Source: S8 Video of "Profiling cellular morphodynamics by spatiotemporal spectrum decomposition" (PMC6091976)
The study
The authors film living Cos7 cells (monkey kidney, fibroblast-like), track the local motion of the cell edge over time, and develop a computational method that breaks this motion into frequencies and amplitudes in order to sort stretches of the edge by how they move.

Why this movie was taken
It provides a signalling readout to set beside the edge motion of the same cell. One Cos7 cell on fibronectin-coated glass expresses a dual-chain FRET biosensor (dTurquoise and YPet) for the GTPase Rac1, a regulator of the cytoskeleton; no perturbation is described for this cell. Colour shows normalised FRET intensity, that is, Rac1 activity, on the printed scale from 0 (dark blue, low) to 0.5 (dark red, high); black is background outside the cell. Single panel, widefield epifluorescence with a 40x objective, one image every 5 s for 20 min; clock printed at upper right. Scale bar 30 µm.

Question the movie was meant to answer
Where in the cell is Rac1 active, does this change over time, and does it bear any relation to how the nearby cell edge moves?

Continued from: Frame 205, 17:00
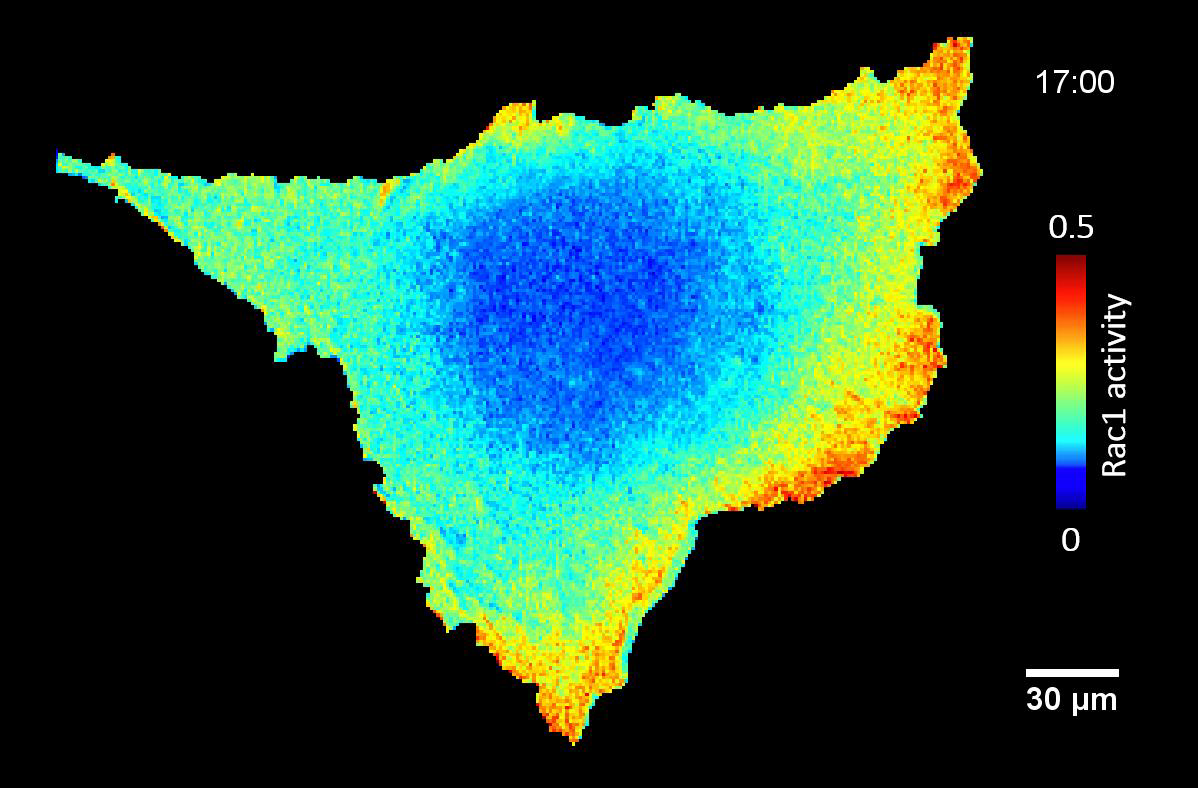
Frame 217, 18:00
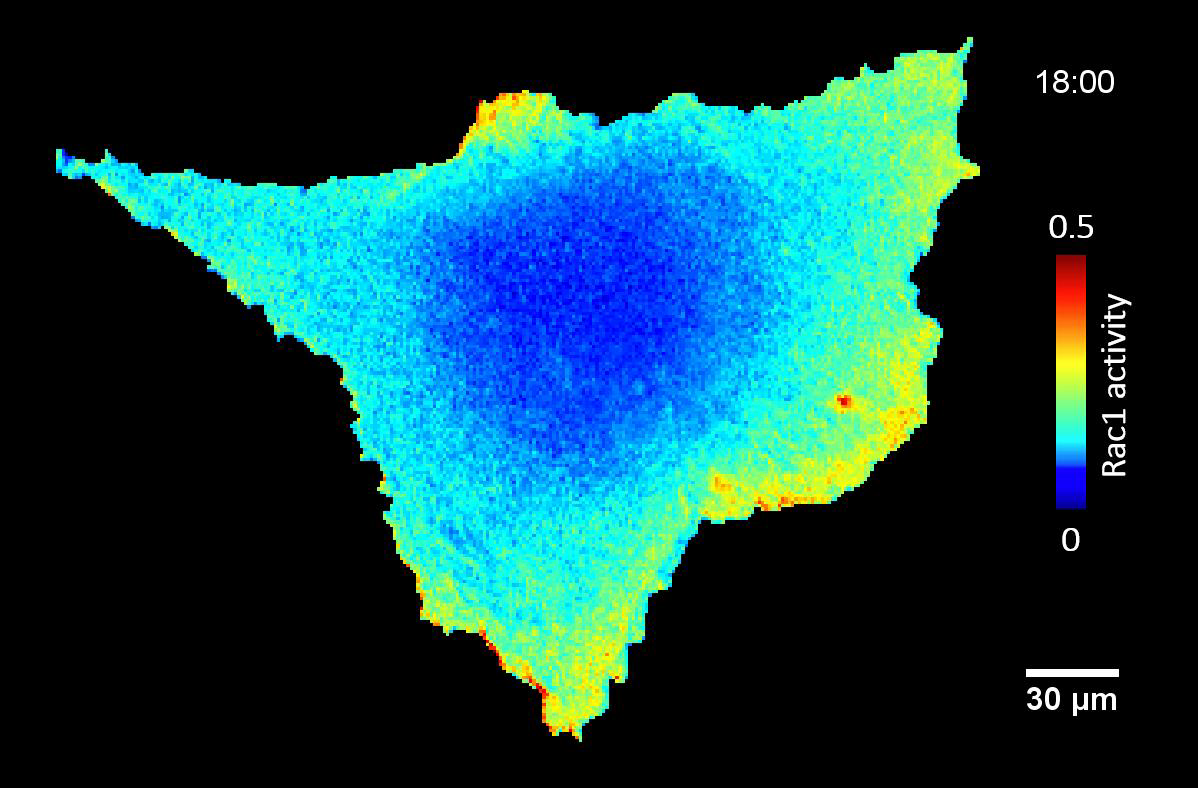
The cell enlarges the young protrusion on its mostly low-activity side while its Rac1 readout falls almost everywhere else. The small lobe on the shoulder between the tapering process and the body sends up a thin, active point by 17:20–17:30, then fills it into a blunt lobe by 17:40 that stays highly active. The lobe's activity rises from about 1.4 to 1.9 times the cell average, mostly after 17:20. Because body and process dim from 17:30, drift may explain much of the general fall but not this local contrast, which fits GEF loading and Arp2/3-driven widening. The margin beside it, along the tapering process, draws smooth.

At the far corner, upper and lower lobes narrow to spurs as activity drops and their flanks recede, consistent with contraction around adhesion-held tips. The broad-side patch dims too, yet its steps even out. About 20 µm behind its edge, a compact spot appears from 17:20 and strengthens, probably a dorsal ruffle or sensor-rich vesicle rather than an edge signal.

The bottom process regains a thin, very active rim on its low-activity-side flank, a less secure reading, and the tooth below the tapering process retracts.

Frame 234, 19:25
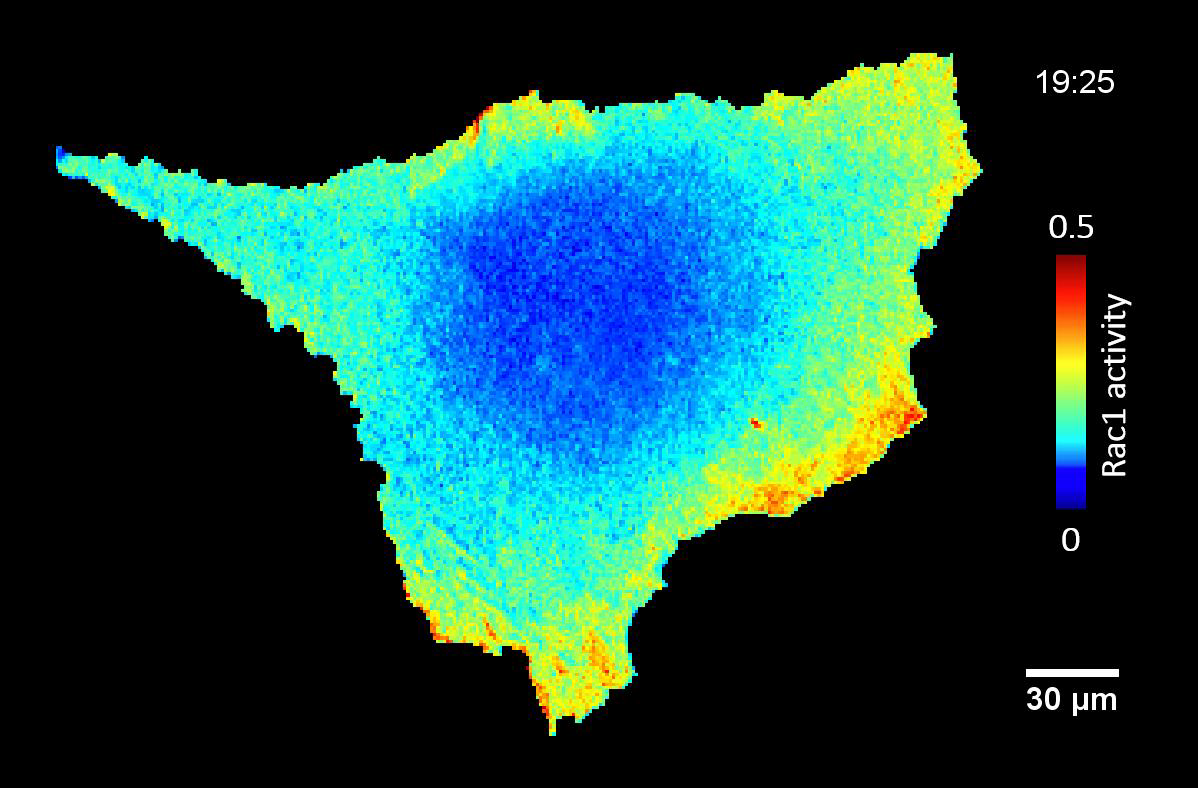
The cell re-raises Rac1 activity at its existing active sites after a dip near 18:15, again with mixed edge responses. In the broad-side patch, the blunt corner brightens from 18:30 and a second site nearer the bottom process peaks at 19:10. Neither drives much advance, and the margin above the corner had already withdrawn by several micrometres, leaving a point that adhesion probably anchors. The body rises too, so drift may contribute, but these hotspots rise more.

The low-activity-side lobe gives a better match: its active band spreads toward the far corner as the neighbouring notch fills, consistent with lateral Arp2/3 pushing. The far corner's thin upper spike retracts by 18:40 while its lower spur widens to a wedge.

The bottom process gains active streaks from 18:55, probably ruffles, as its shoulder extends and a cleft sharpens beside it. The interior spot fades by 18:40 and another appears elsewhere by 19:25, supporting transient ruffles or vesicles.

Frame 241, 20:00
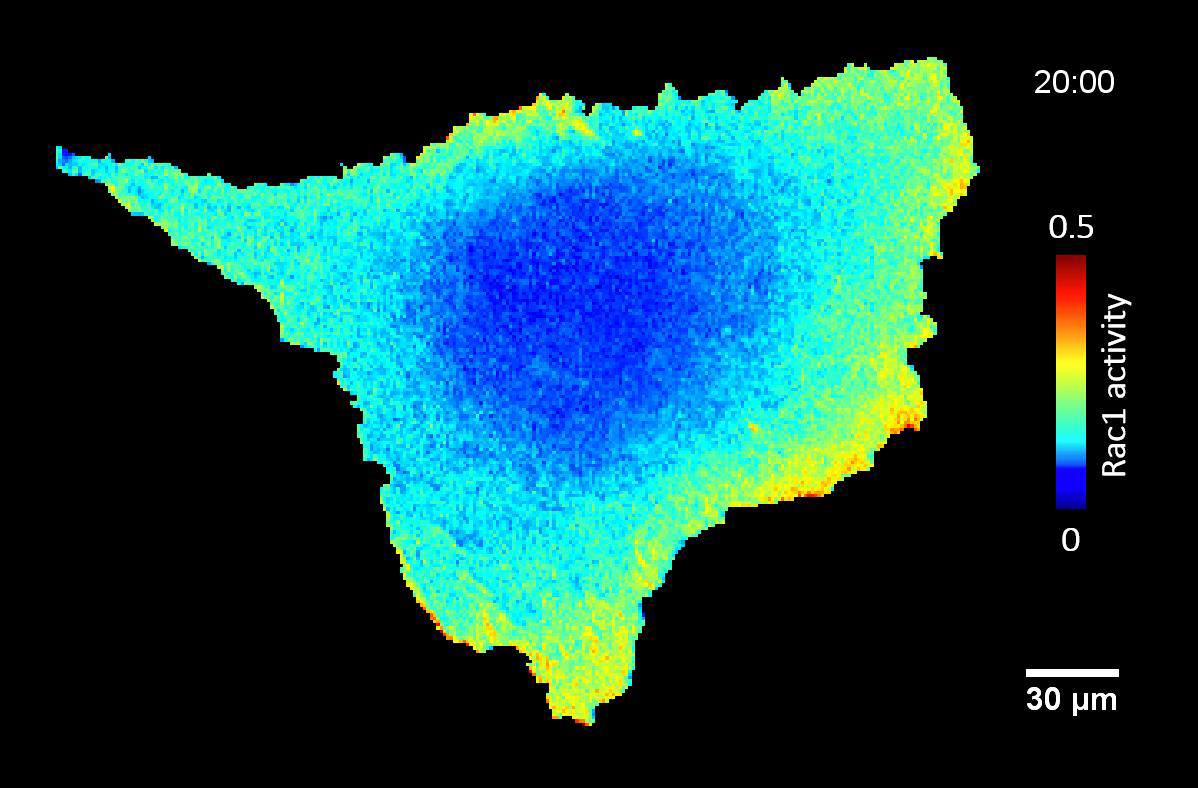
The cell ends the movie with the orientation of its polarity intact, although less contrasted than at the start, while its active sites keep shifting. Rac1 activity peaks almost everywhere at 19:35–19:40, then falls by 20:00; since the body follows, drift could account for much of this swing.

Along the broad-side patch, the hotspot nearest the bottom process gives way to a thin active rim closer to the blunt corner. The old site withdraws a few micrometres. The blunt corner's underside bulges by 19:35 and then draws back past its starting position by 20:00, while the bay above it partly fills, so only the bay shows a net gain that fits local Arp2/3 pushing.

By 19:50, the bottom process fills its broad-side hollow into a nearly straight flank, but its opposite shoulder draws into a smooth arc behind a highly active rim, repeating the ambiguous mismatch. The interior spot strengthens until 19:35 and has faded to about half by 20:00, again favouring a transient ruffle or vesicle.

Overall, active stretches often accompany protrusion or widening, but they withdraw about as often as they advance, so contraction, tension and adhesion probably help decide which way the edge moves.

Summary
GEFs load Rac1 with GTP, GTP-Rac1 drives branched actin through WAVE and Arp2/3, and GAPs shut it off; the FRET readout reports this local balance. Throughout 20 minutes, this Cos7 cell keeps Rac1 activity low over its body and high along the broad side and at its far and bottom corners. The orientation of this polarity holds, but its contrast weakens: the centre rises from about 0.05 to 0.09 on the scale, and the far corner falls from about five to three times the centre. Slow drift could contribute. The margin shifts by several micrometres, yet the cell's centre moves only about 4 µm and its area varies by 5%, so protrusion and retraction nearly balance.

Active sites change over tens of seconds to minutes. Broad-side bulges merge into an advancing active band by 04:10, which withdraws by 05:00. Activity then peaks at the far corner (05:45, 08:45), rises along the broad side around 11:00–11:50, and reappears at the blunt corner (15:10–15:30), beside it (16:45) and on the mostly low-activity side (17:00–17:40). Contraction, tension and adhesion probably decide which active stretches advance. Fast whole-cell flicker of up to about a fifth between frames affects body and edge together and is probably imaging.

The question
The movie answers where and when clearly, but the relation to edge motion only partly. Rac1 is most active in peripheral patches on the broad side and at the two corners, as at 00:00, 04:10 and 08:45. These patches brighten, fade and shift, while the centre stays lowest.

High activity often accompanies advance or widening: 02:15–02:50, 04:10, 05:45, 15:30, 16:45 and 17:40. It also accompanies stalled or withdrawing edges (02:05, 04:35, 13:20), and moderately active margins advance (09:10–09:35). Over the whole movie, the most active fifth of the edge is advancing 39% of the time and withdrawing 41%, so high activity marks a restless edge but not its direction. Corrected for the whole-cell flicker, activity correlates only weakly with edge velocity. An apparent lag of 20–30 s behind advance is no firmer, because a fixed activity gradient sampled by a moving edge gives the same lag; what remains is weak (r about 0.15) and nearly simultaneous. In other mammalian cells, Rac activity is enriched during protrusion with almost no delay [PMC10724141]. One unperturbed cell shows no cause.

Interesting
1. The bottom process repeatedly draws in its low-activity-side flank behind a thin, highly active rim (05:45, 08:45, 15:30, 20:00). The rim is there when the flank advances too, reading about 1.3 times the band behind it against 1.5 during withdrawal, so it is mostly a standing feature of this edge. Rac1-GTP can peak at the fastest retraction in other cells [PMC8942371], and low signal at thin edges can create false ratios [PMC8418531]; the movie cannot choose. A binding-dead sensor, a volume marker and myosin inhibition would help separate these.

2. The blunt corner stays within several micrometres of one place while its neighbours retreat and refill, and it regains activity repeatedly (15:10, 18:30). A long-lived adhesion might recruit Rac1 GEFs. I am fairly confident of the persistence, but the adhesion is a guess. Paxillin imaged with the sensor, and FAK inhibition, would test it.

3. Compact spots and streaks appear behind the margin and disappear within tens of seconds to almost three minutes (11:25–14:10, 13:00–14:20, 17:20–18:35, 19:15–20:00). They could be dorsal ruffles, vesicles or ratio artefacts; confidence is low. Confocal imaging with actin and endosome markers would distinguish them.

